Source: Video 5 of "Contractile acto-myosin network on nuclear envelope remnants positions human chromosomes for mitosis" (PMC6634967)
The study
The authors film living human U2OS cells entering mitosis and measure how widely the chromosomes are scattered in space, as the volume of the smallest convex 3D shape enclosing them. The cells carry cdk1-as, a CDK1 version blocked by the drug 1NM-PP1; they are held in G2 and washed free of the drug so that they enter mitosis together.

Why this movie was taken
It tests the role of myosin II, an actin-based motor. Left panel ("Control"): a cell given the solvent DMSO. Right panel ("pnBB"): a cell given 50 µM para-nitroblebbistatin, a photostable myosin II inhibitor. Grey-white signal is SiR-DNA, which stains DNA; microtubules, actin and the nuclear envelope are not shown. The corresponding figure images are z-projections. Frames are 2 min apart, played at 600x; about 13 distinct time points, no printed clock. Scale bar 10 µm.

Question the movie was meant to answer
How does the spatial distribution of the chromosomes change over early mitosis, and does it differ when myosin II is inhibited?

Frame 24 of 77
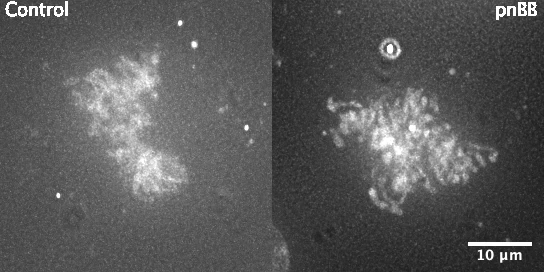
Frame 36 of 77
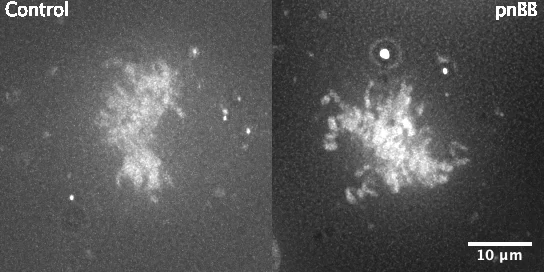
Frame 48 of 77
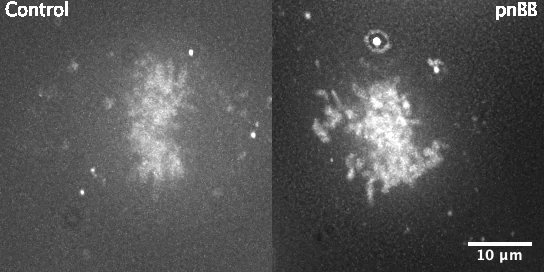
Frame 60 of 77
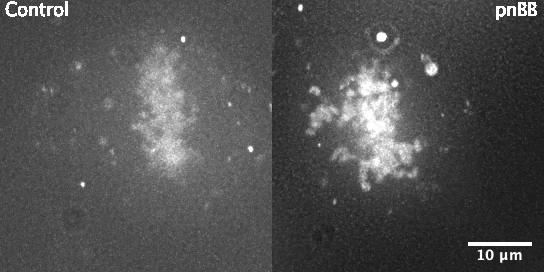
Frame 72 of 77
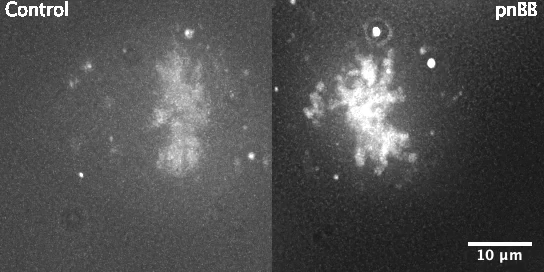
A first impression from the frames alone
The pnBB band seems to change orientation, leaving stragglers that began at its end on its flank. Seen: at frames 24-36 the dense pnBB chromatin runs obliquely, and the persistent stragglers lie near one end of that axis. By frames 55-72 the band lies roughly across the original nuclear long axis, and the same side's stragglers now lie off its flank. Established: the plate forms across the spindle axis, so chromosomes off its flank are on a pole side. Inference: these chromosomes may have become polar because the spindle turned or was re-formed while they stayed put, not because they started behind a pole. This differs from the simple reading that poor early clearance stranded them behind a fixed pole, and suggests testing whether late spindle rotation plus slow clearance produces polar chromosomes. Alternatively, the spindle axis was fixed all along and chromosomes only redistributed along it.

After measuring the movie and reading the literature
Spindle turning not needed for stranded chromosomes
In the one myosin-II-blocked cell filmed here, the chromosome cloud changes direction as it tightens, but no spindle is visible, the chromosomes show no net rotation, and one arm of the cloud shrinks much faster than the other, so a turning spindle is possible but not needed to explain the chromosomes left behind.

The test that matters cannot be run: this movie shows DNA only, so the spindle axis of the single pnBB cell (n = 1) is unseen. What follows is indirect.

When the nuclear envelope breaks down, chromosomes behind a spindle pole are hard to reach and arrive late. The reader saw the pnBB band change direction while a few chromosomes stayed on the left, and asked whether the spindle had turned and so made them polar.

The change of direction is real. From 8 to 24 min the axis of the whole cloud swings clockwise by about 45 deg, and the left chromosomes keep their place about 10 um from the centre. Two observations suggest that chromosomes were cleared unevenly rather than turned: the right arm shrinks from 92 to 27 px while the left goes from 82 to 59, and chromosome texture shows -1 +- 5 deg of net rotation. The core is less clear. Within 45 px it turns about 20 deg after 10 min, within 55 px about 35, and the brightest third turns about 50, which goes against my reading. PIV also found only half of the turn in the DMSO cell, so it can under-read.

The neighbouring DMSO cell does turn, about 40 deg, by outline, texture and notches, and forms a clean plate. In Video 7 the control spindle turns about 25 deg with poles visible. So 2 of 2 turning controls keep no lasting polar chromosomes: turning alone is not sufficient in these cells. In the one LINC-DN cell, chromosomes surround the left pole before its large turn, by eye, but a clump lies behind the pole afterwards, so a contribution is not excluded.

Notches suggest a steady pole axis of 15-30 deg, yet this proxy fails in LINC-DN and carries little weight.

The source paper already reports polar chromosomes under pnBB, marking one at +10 min beside visible microtubules, and attributes persistence to envelope remnants beyond the poles. Four of its supplements were read by caption only. The nearest paper, PMC13258745, tracked poles and kinetochores: 23 of 30 kinetochores polar at breakdown fail to congress when myosin II is inhibited. It did not count kinetochores that became polar later; only that is left open.

Verdict: outline turn confirmed in 1 of 1 cell; a spindle turn creating polar chromosomes is not supported, nor excluded. Uneven clearance with little turning is the best account, about 60%, inferred.

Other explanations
1) Large spindle turn (40-50 deg) past stationary stragglers, the reader's proposal, about 12%. For: outline and brightest-core axes; stragglers hold position. Against: texture and notches. Chromosomes around a turning spindle need not rotate with it, so texture is not decisive. 2) Modest turn (10-35 deg) plus slow clearance moved some stragglers from beside to behind a pole, about 20%. For: core axis at 45-55 px. Against: 10-16 min texture rotation only +2.6 +- 3 deg; weak early anisotropy. 3) Tilt in depth or late pole separation, about 8%; projections cannot test it, though this cell line usually enters with an almost fully elongated spindle. 4) Drift, repeated frames, display scaling: rejected (thresholds agree; translation cannot turn an axis; repeats accounted for). A turn alone is not sufficient in the cells counted: 2 of 2 turning controls (Video 5 DMSO by DNA, Video 7 by tubulin) keep no lasting polar chromosomes.

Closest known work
Nearest: PMC13258745 (eLife 2026, opened), same U2OS cdk1-as line, poles and kinetochores tracked in 3D: 23 of 30 kinetochores polar at NEBD fail to congress with azBB, all congress in controls. It supports stragglers that began behind a pole. It differs by selecting kinetochores polar at NEBD, so those becoming polar later are not counted; that is all that is left as new, and it is unshown here. PMC6634967 (source, opened): persistent polar chromosomes with pnBB or LINC-DN; no rotation analysis. PMC9101661 (opened): review; polar route set by initial position relative to poles. PMC10791920 (opened): LINC places centrosomes on the short nuclear axis in RPE-1, impaired in cancer lines including U2OS. PMC6320846 (opened): VEGFR inhibitors give misalignment and out-of-plane spindle rotation as separate effects.

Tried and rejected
Whole-outline moments alone (arms dominate). Coarse registration (correlation 0.15-0.5; cross-check only). Control PIV before 6 min (9 vectors, error 56 deg). Bead pair after 14 min (top bead leaves the window). Notch axis as pole proxy: valid in Video 7 control, fails in LINC-DN, down-weighted. Tubulin second moments in Video 7 noisy when the spindle rounds up; peak-pair poles used too, with some wrong peaks (L 38). Not done: single-straggler tracking, axis measurement in Videos 1 and 4, pole angles from the pnBB figure panel.

